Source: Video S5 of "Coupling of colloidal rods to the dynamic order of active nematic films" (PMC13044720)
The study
The authors place micrometre-scale magnetic rods (10 to 30 µm long) close to active nematic films and track them, with and without magnetic fields. The film is cell-free: a dense layer of fluorescent microtubule bundles at an oil-water interface, driven by kinesin motors and ATP. Rods sit in the water about 5 µm above the film.

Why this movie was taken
If it is Video S5, a magnetic field turned a 29 µm superparamagnetic rod away from the local director (the local direction of the microtubule bundles) and was removed before the first frame. It would be bright-field, contrast-enhanced to show the film texture, at 2 frames per second. In other videos the rod is left free, or is held by a hand magnet. Single grey-scale panel, seen in the plane of the film; no printed clock or scale bar.

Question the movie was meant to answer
How do the rod's position and orientation change over time, compared with the flow and texture of the film around it?

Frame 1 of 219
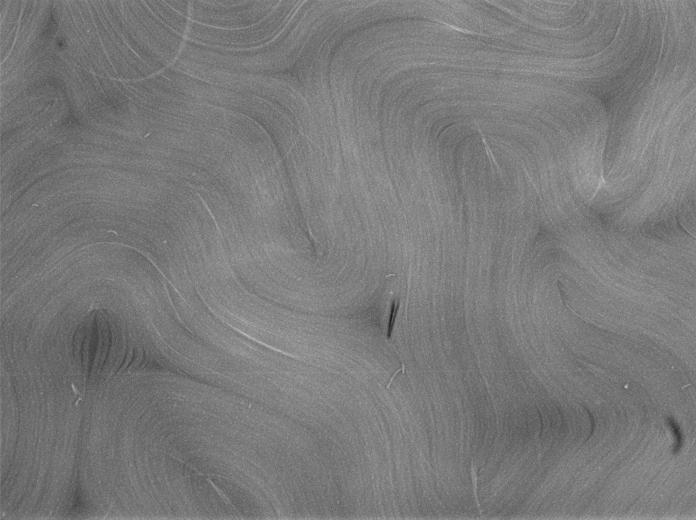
The system is a cell-free active nematic. Microtubules are packed into bundles at an oil-water interface, where kinesin motors burn ATP to slide oppositely oriented filaments apart. Bundles therefore extend, and in such films this extensile stress makes aligned regions buckle, creating pairs of +1/2 and −1/2 defects that annihilate when opposite charges meet (PMC6104062). The +1/2 defects propel themselves, while the three-fold −1/2 defects are mostly carried by the flow. A passive magnetic rod in the water just above feels this activity through viscous coupling, and perhaps through the film's resistance to being disturbed. Its motion should show whether it follows the local director, the flow's rotation, or an outside field.

The film is already strongly bent, with bundles sweeping in arches and hairpins around several +1/2 defects, one ending a dark line just up and to the left of the central rod. Dark, lens-shaped gaps behind a hairpin head at the lower left suggest bundles have parted there. The rod is the straight dark object near the centre, and it sits beside a dark wedge where three bundle domains meet, a −1/2 defect. It lies within about 15 degrees of the bundles on its right. Its lower end is sharp and its upper end splays and blurs, so it probably already tilts out of the film plane, and a field may still be acting. A single frame cannot show flow.

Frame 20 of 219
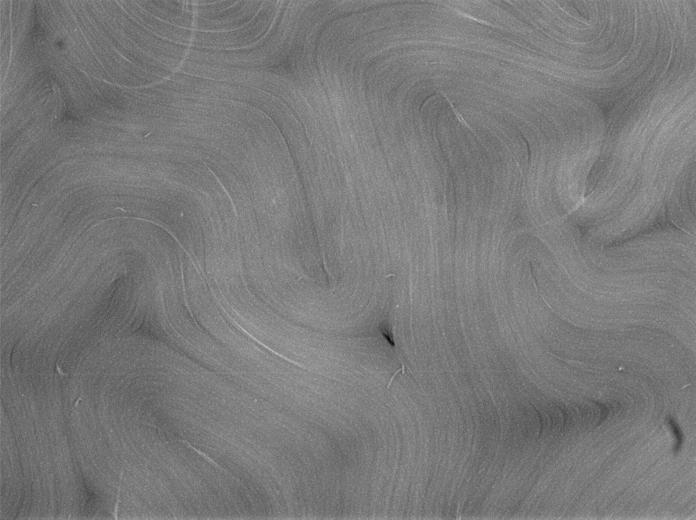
Motor-driven extension keeps pushing the +1/2 defects through the film. The one above and left of the rod advances toward it, two hairpins on the rod's right move up and left, and the bright-tipped head farther right moves down and left, while the lodged specks stay put, so this is film flow and not stage drift. At the lower left, the hairpin's head advances up and right as the lens-shaped gaps shear and close, so flow has brought the parted bundles back together. At the lower right, the row of dark cracks along a bent band sharpens and a +1/2 and −1/2 can just be told apart along it, an early stage of defect-pair creation.

The rod first drifts slightly downward with the film and tilts a little further. Then, between frames 17 and 20, its projected length falls to roughly half and its tilt reverses, while the bundles beside it keep their direction. The film around it turns only about 4 degrees over the whole interval, so flow cannot do this. The rod pivots about its sharp lower end while the blurred end swings over, as if one end stays near the film and a magnetic torque lifts and turns the other. No field record shows that torque directly.

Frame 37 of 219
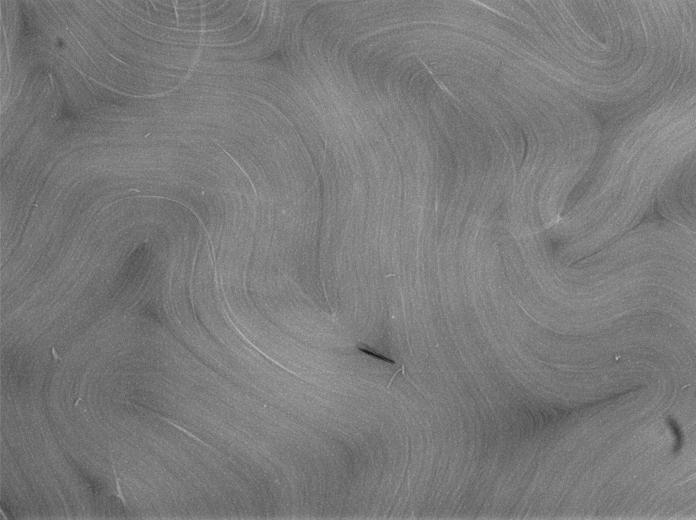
The rod swings down until it lies flatter than at the start and strongly across its original direction, so it was probably turned by a magnetic torque that acts during the movie, not before it. By about frame 29 its projection is longer than in frame 1 and both ends look equally sharp. It then lies steeply across the bundles on its right, which keep their direction. The rod holds until about frame 33, then rotates back through roughly 10 to 15 degrees, toward the bundles sweeping past on its left and below. That reversal could be the start of realignment after the field drops, but shear from the film or a changing field would look similar.

The +1/2 defect above and left of the rod closes to under a rod length from the −1/2 wedge, so they may annihilate beside the rod. Farther right, a small hairpin that had been moving up and left reaches a −1/2 just ahead of it, and both fade as the bundles straighten, probably an annihilation. At the lower right, the cracks collapse into a narrow dark line capped by a rightward-moving hairpin. The +1/2 head and its −1/2 partner move apart along that line, confirming pair creation.

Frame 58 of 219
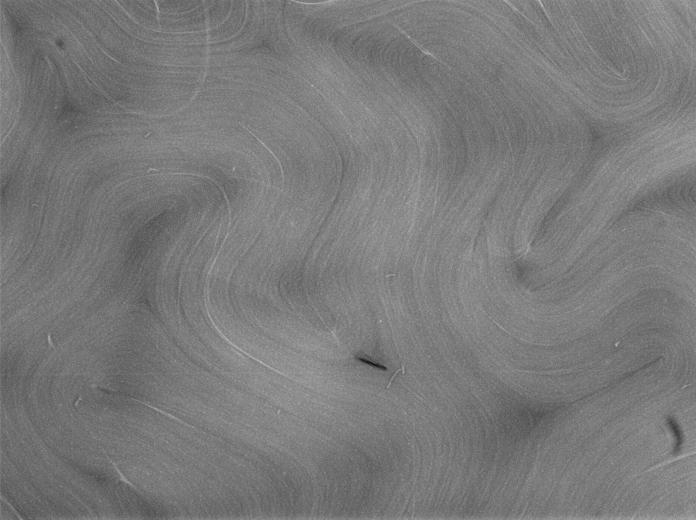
The rod mostly keeps its angle while it is carried along, with one brief exception, as motor-driven extension goes on reshaping the film. It moves about a quarter of its length, mainly down, past debris that stays fixed, and a speck in the film above it moves down and left too. At frames 56 and 57 it flicks about 15 degrees and recovers by frame 58, a jump far too quick for the surrounding bundles, which turn only a few degrees in the whole interval. It otherwise lies close to the bundles on its left and below, at the edge of the −1/2 wedge. It may therefore have settled along that domain's director, but the flick suggests that a field is still acting and could hold it at the same angle. A slightly shorter projection suggests a small out-of-plane tilt.

The +1/2 defect closes on the wedge to within about half a rod length, without annihilating yet, and its trailing line bows into an S, as expected for the bend instability of extensile bundles. To the right, a band of aligned bundles elongates behind the bright-tipped +1/2 head, which keeps travelling down and left. At the lower right, the hairpin pulls further from the dark wedge at the other end of its line.

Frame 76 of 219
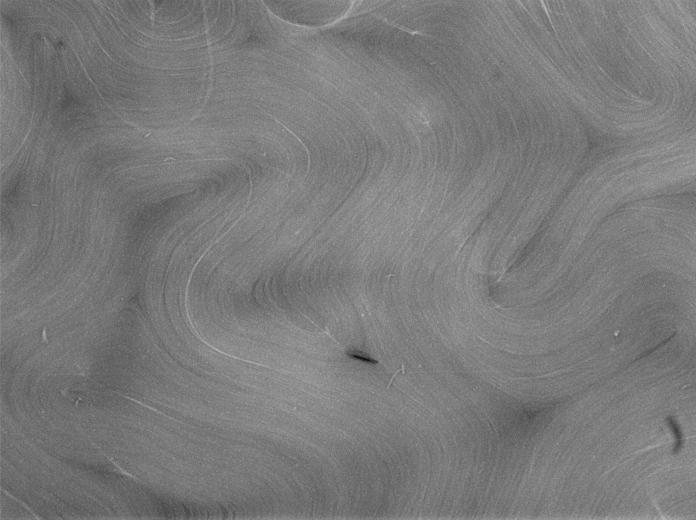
The rod is turned off its resting angle and then snaps back, probably as a magnetic torque is applied and released. It swings about 45 degrees with a brief partial reversal, holds across the bundles below through about frame 73, and returns within 3 frames by frame 76. The nearby bundles barely turn meanwhile, so flow rotation alone is too slow. The rod snaps back by pivoting about its sharp right end, while the other end lifts and blurs, so this is not a flat rod relaxing onto the film. Its return to nearly its earlier angle, along the bundles below, could still reflect a preferred alignment, but an active magnetic return is at least as likely.

Beside the rod, the descending +1/2 and the −1/2 wedge close until they can no longer be told apart, so they are probably annihilating there. Extension sharpens the S-fold left of the rod. Its upper bend is led by the hairpin head that began the movie at the lower left, now moving right. Its lower bend moves left and opens a row of dark cracks, like those before the pair creation at lower right. On the right, the bright-tipped +1/2 head keeps advancing down and left.

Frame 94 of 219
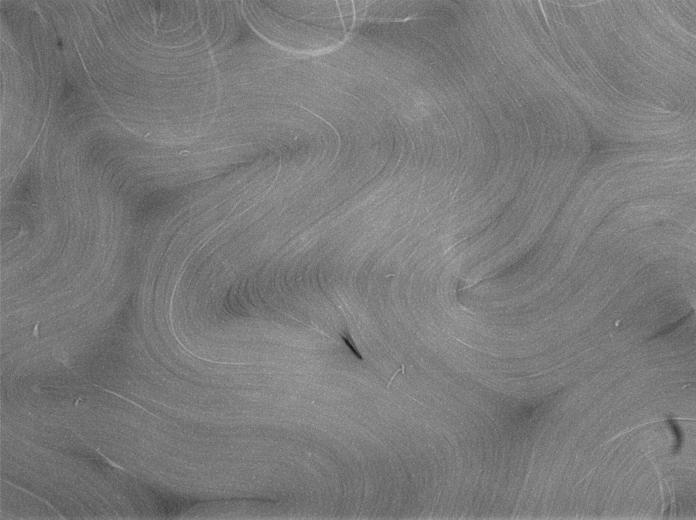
The rod makes a second abrupt turn, and this time it stays turned. Between frames 79 and 82 it swings roughly 30 to 35 degrees, then holds its angle through frame 94, at about three-quarters of its longest projection and with a blurred upper end, so it is tilted out of the film plane. The bundles below keep their shallower direction, so the director there does not restore it. A sustained magnetic torque is the likeliest cause. However, the rod now lies within about 10 degrees of the steep bundles above and to its right, so the director on that side could also be holding it. It drifts up and left throughout, and specks in the film above and beside it move the same way, so flow carries it.

No three-fold junction is left beside the rod. The bundles above and below now meet smoothly there, as expected after the +1/2 and −1/2 defects annihilate. Extension continues to deepen the S-fold: its upper head moves right, its lower bend left, and the lower row of cracks lengthens toward the rod. Near the lower edge, left of the rod, cracks collapse into a dark line growing rightward, probably another pair creation. The right-hand +1/2 head now travels mainly left.

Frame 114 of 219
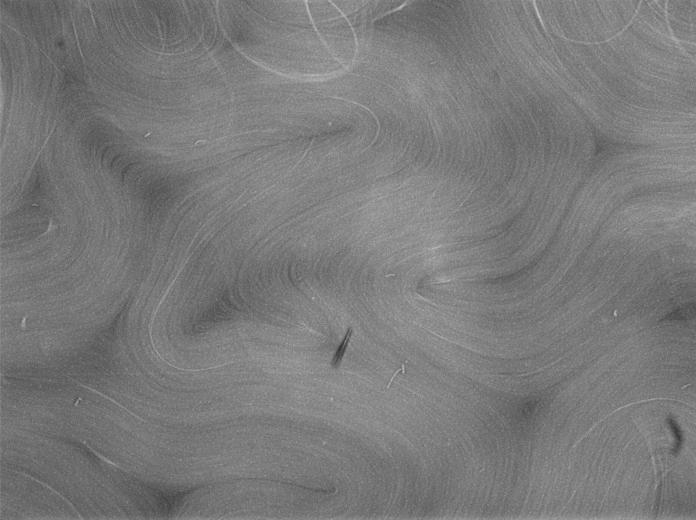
The rod makes its largest turn so far, and the film can hardly be the driver. It holds its steep angle until about frame 101, then rotates in one direction through roughly 115 to 120 degrees by frame 114, in 13 frames. It passes through the direction of the bundles below without pausing and ends strongly across them, while the film around it turns less than 10 degrees. A magnetic torque that overcomes any director-aligning resistance is the likeliest cause, perhaps from a moving hand magnet. The earlier hold was therefore probably magnetic too. The rod's blurred, splayed lower end shows that it still tilts out of plane, with the same end sharp as before.

Meanwhile, motor-driven extension carries the S-fold's upper head right on a tightening dark line. The cracks of its lower bend condense, and from about frame 100 a new +1/2 head moves left and down from a −1/2 left behind; by frame 114 they are about a rod length apart. This is a clear pair creation. The line near the lower edge lengthens rightward behind its hairpin, supporting pair creation there too. The right-hand +1/2 head advances left toward the rod's neighbourhood.

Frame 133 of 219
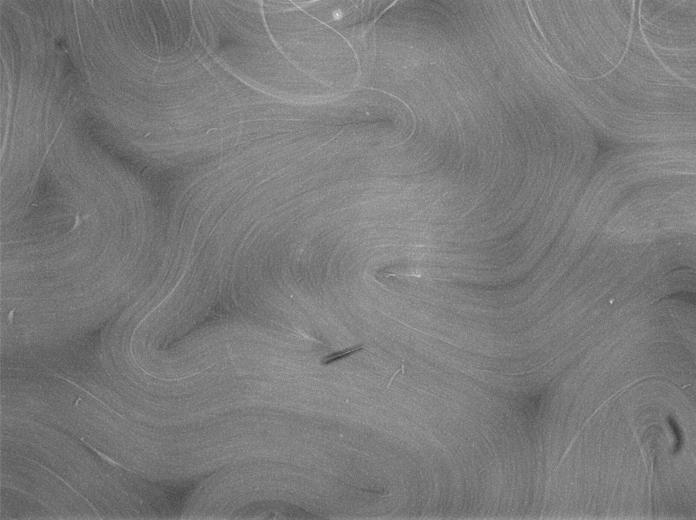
The rod is still being turned by something other than the film, most likely a changing magnetic field. By frames 117 to 118 it points almost straight across the bundles beneath at about two-thirds of its projected length, with a sharp upper end and a spread lower end, so it is tipped well out of plane. It then swings back roughly 80 degrees by frame 122, reverses by about 20 degrees by frame 129 and returns by frame 133, at full projected length. The film around it turns less than 10 degrees in all, and the rod still crosses the bundles, so this is not settled alignment with the director. Its centre hardly moves, even though nearby defects travel about a rod length. Specks above it run left and specks below it run right, so it sits between opposing flows.

Motor-driven extension propels the +1/2 heads: the S-fold's upper head runs right, the right-hand one left, and the hairpin near the lower edge right. The S-fold's lower head keeps moving left and down from its −1/2 partner on a dark line. Three-fold junctions, likely −1/2 defects, shift much less, as expected without self-propulsion. Ahead of the right-hand head, the dark ripples fade as bundles are rearranged.

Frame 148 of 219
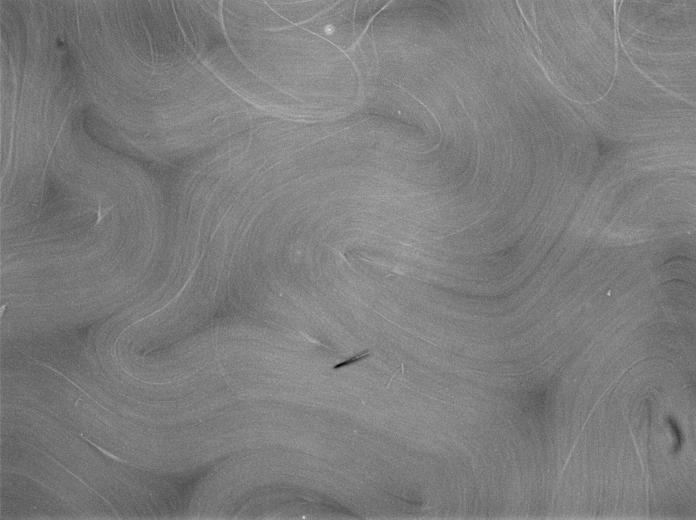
The rod holds its in-plane angle while its tilt reverses. At frame 133 both ends are similarly blurred; by about frame 138 the lower-left end has become sharp and dark and the upper-right end splays, the opposite of earlier. The raised end has probably changed over as the rod tipped through the film plane, something a changing field would do more readily than in-plane flow. Its in-plane direction wobbles only a few degrees, still across the bundles beneath, so a magnetic torque probably pins it, although slow relaxation toward the director could look the same over so short an interval.

The rod also drifts right and down by about a quarter of its length. This runs opposite to a nearby +1/2 head. Motor-driven extension propels that head left and upward, so it passes above the rod instead of continuing toward it. A speck above the rod moves left, while a speck below moves right by about twice the rod's shift, so the rod is probably caught in the return flow beside the defect.

The S-fold's heads keep separating, the upper one now turning downward. Their dark lines fade, probably as bundles refill the depleted gaps. The three-fold junctions barely move.

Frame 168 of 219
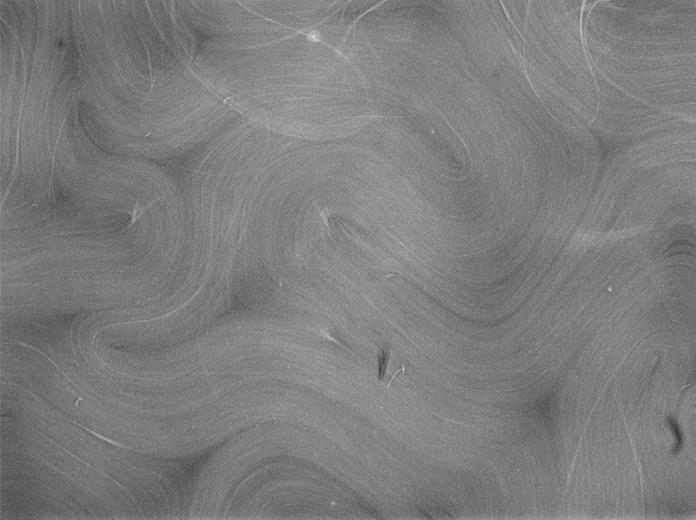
The rod stands on end and lies back down at a new angle, something in-plane film flow could hardly do. Until about frame 155 it turns roughly 20 degrees toward the director of the bundles beneath, but does not settle there. Its projection then shrinks to a dot by frame 161, so it points nearly perpendicular to the film, and by frame 168 it has lengthened again across the bundles, with a sharper lower end and a splayed, defocused upper end. A magnetic field swinging through the film normal is the likeliest cause. The steady angle I called pinned was only temporary.

The rod's middle shifts right by most of a rod length, but much of that is the pivot. Its right end hardly moves as the rest swings up over it, and it comes down again near the same point. One end therefore stays close to the film while the field lifts the other. Specks below and the bright streak on its left move right by about half a rod length while lodged debris stays put, so the rest of the drift fits transport by flow.

Motor-driven extension sends the +1/2 head above the rod up and left and the S-fold's heads further apart. The three-fold junctions shift less.

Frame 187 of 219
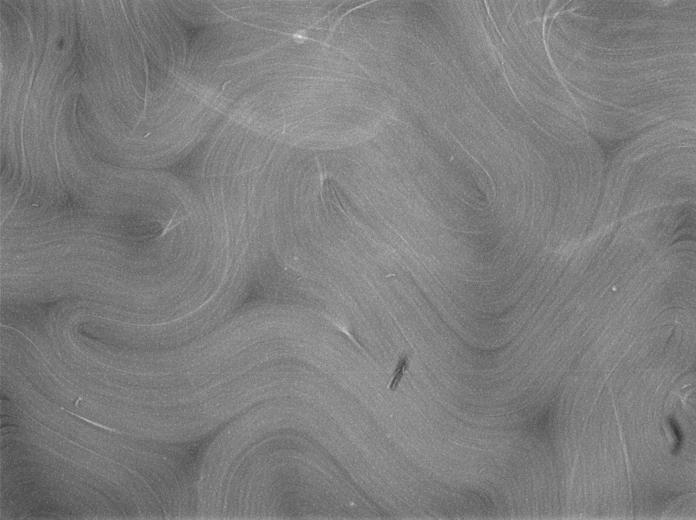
The rod now turns slowly enough that film flow alone could be rotating it. It swings only about 15 degrees over 19 frames, mostly between frames 171 and 181. The bundles around it and the bright streak in the film just left of it turn by a similar amount in the same sense. The rod therefore keeps crossing the bundles at 55 to 57 degrees and does not relax toward the director. Vorticity transmitted through the thin water layer would explain this, but a slowly changing field could also turn it or oppose its alignment. The rod looks broad and blurred, more so toward its upper end, so it probably still tilts and may sit higher in the water than before.

The rod drifts right and down by about half its length, over a lodged fragment. The streak and specks in the film below also move right, supporting transport by flow.

Motor-driven extension carries the +1/2 head above the rod mainly upward and the S-fold's upper head down and right. At the left of the film, a fork-tipped +1/2 head pushes right and a dark, depleted zone widens behind it, while the three-fold junctions shift less.

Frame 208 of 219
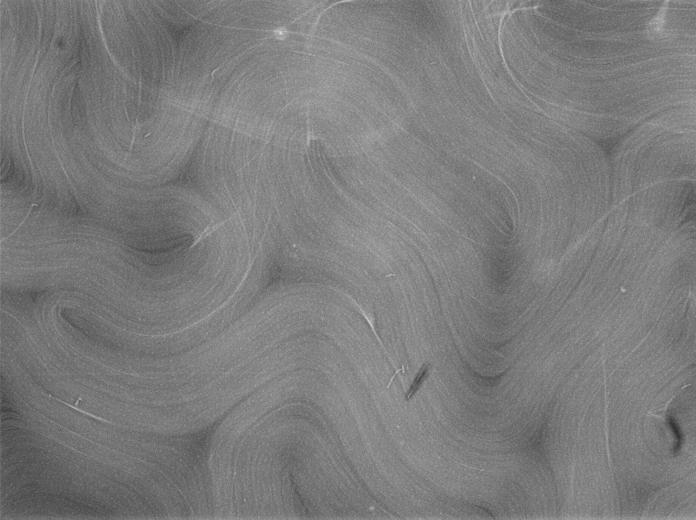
The rod keeps behaving like a passenger of the film's flow, but without aligning with the bundles. Over 21 frames it drifts right and down by about half its length, uncovering a forked fragment that stays lodged, while specks in the film below also move right and down. The bright bundle on its left moves right, lengthens and steepens by roughly 20 degrees. The rod turns about 10 degrees in the same sense, close to the 12-degree turn of the bundles around it as a whole, so it still crosses them at nearly 55 degrees. Coupling to vorticity through the water could explain this, perhaps opposing a weak alignment with the director, although a weak field remains possible. The rod stays broad and blurred even where it is clear of the fragment, so it probably still tilts or sits above the focal plane.

To the rod's right, a U-shaped bend tightens and opens dark cracks, possibly an early bend instability preceding pair creation. Motor-driven extension still propels the +1/2 head above the rod up and left, and the S-fold's upper head down and right. The nearest three-fold junction moves less.

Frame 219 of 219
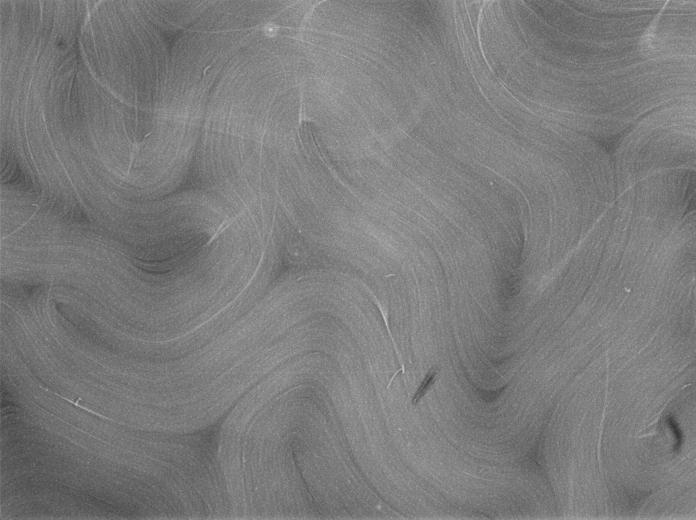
The rod ends the movie as a slow passenger of the film, still far from the director. Over these 11 frames it drifts right and down by roughly a fifth of its length past the lodged forked fragment. It turns only about a degree, in the same sense as the steepening bright bundle on its left, and still crosses the bundles around it by roughly 50 to 60 degrees. Transport and weak rotation by flow therefore fit. Any director-aligning torque must be slow here, or opposed by a residual field. The rod's persistent tilt, repeated fast swings and upright episode fit a rod held up by a hand magnet. A rod turning once toward the director after its field was removed would not do this, so this is probably not Video S5, and the 2 frames per second belonging to that video may not apply.

Motor-driven extension goes on: the +1/2 head above the rod runs up and left, the S-fold's upper head right and down, and the fork-tipped head at the left of the film right, all farther than the nearest three-fold junction. Cracks lengthen behind the fork-tipped head. The U-bend beside the rod moves down and its cracks gather into a small wedge, but no separated defect pair is visible.

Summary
Kinesin motors burn ATP to slide microtubules apart, so bundles extend and aligned regions buckle. Self-propelled +1/2 defects then drive flow that a nearby passive rod feels through the water. Over 219 frames the film remodelled continually. The right-hand, bright-tipped +1/2 head travelled roughly ten rod lengths, passing above the rod between about frames 112 and 168. Bend produced probable defect pairs at the lower right (by frame 20), in the S-fold's lower bend (about frame 100) and near the lower edge (by frame 94). The S-fold's upper head was not new: it was the hairpin that began at the lower left. Pairs also disappeared: a hairpin on the right met a −1/2 by about frame 30, and a +1/2 reached the −1/2 wedge at the rod and probably annihilated between about frames 60 and 85.

The rod was tilted out of plane from the start, with one end usually sharp and the other blurred. It made abrupt turns from frame 17, lay along nearby bundles around frames 37 to 58, snapped away and back by frame 76, then swung through about 115 degrees by frame 114. Its tilt reversed by frame 138 and it stood nearly on end at frame 161. The film around it turned less than 10 degrees in any of these intervals, so a changing magnetic torque probably drove the swings. From frame 168 it drifted right and down with slow rotation, still crossing the bundles.

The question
The movie answers this partly. Position is fairly clear: the rod drifted down-left, then up-left, then right and down, ending about two rod lengths from its start. Specks in the neighbouring film moved the same way in nearly every interval, and the rod hardly moved when it sat between opposing flows, so it was probably carried by the film throughout. Part of the shift in frames 17 to 29, 73 to 76 and 150 to 168 was instead the rod pivoting about one end. Orientation is less clear. Frames 17 to 29, 56 to 61, 73 to 82, 101 to 133 and 155 to 168 show turns too fast or too far out of plane for film flow. Frames 37 to 58 and 76 suggest alignment with the director, but a tilted, magnetically handled rod could lie there by chance. From frame 168 the rod and the bundles turned together, keeping 50 to 57 degrees between them, so it followed the film's rotation without aligning.

Without a field record, magnetic torque cannot be separated from film torque. In one of the paper's close-up realignment movies the rod stays flat and turns one way onto the bundles. The content here fits Video S4 better, in which a hand-held magnet holds the rod roughly perpendicular to the film and the rod is carried by it. That video was taken at 1 frame per second, which would make this movie about 220 s long, not 109 s.

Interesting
1. Rows of dark cracks opened at strong bends before probable pair creation at three sites. Distortion walls are known to be preferred sites for new pairs (PMC6104062), but here the film seems to part first, so cracks could forecast defects. They do not always: the lens-shaped gaps at the lower left closed without an obvious new pair. Moderately sure. Test by measuring local bend, microtubule density and crack-to-defect delay across many events and ATP levels.

2. One likely −1/2 defect, toward the upper right, stayed within about half a rod length from frame 58 to 219 while +1/2 heads crossed many. Lack of self-propulsion explains slowness, but such persistence might mean balanced surrounding flows or local pinning. Sure of the persistence, unsure of the cause. Test with velocimetry and by comparing many −1/2 tracks for repeated stopping places.

3. After standing on end, the rod stayed broad and pale and remained across the bundles for the last 50 frames, though it moved with them. It may have settled higher in the water, where flow still carries it but any aligning torque is weaker, or a residual field held it. Its forked look is probably out-of-focus tilt, not two joined rods, since the fork switches ends and vanishes when the rod lies flat. Low confidence in the cause. Test with height-resolved imaging, a logged field, and no-field and ATP-free controls.

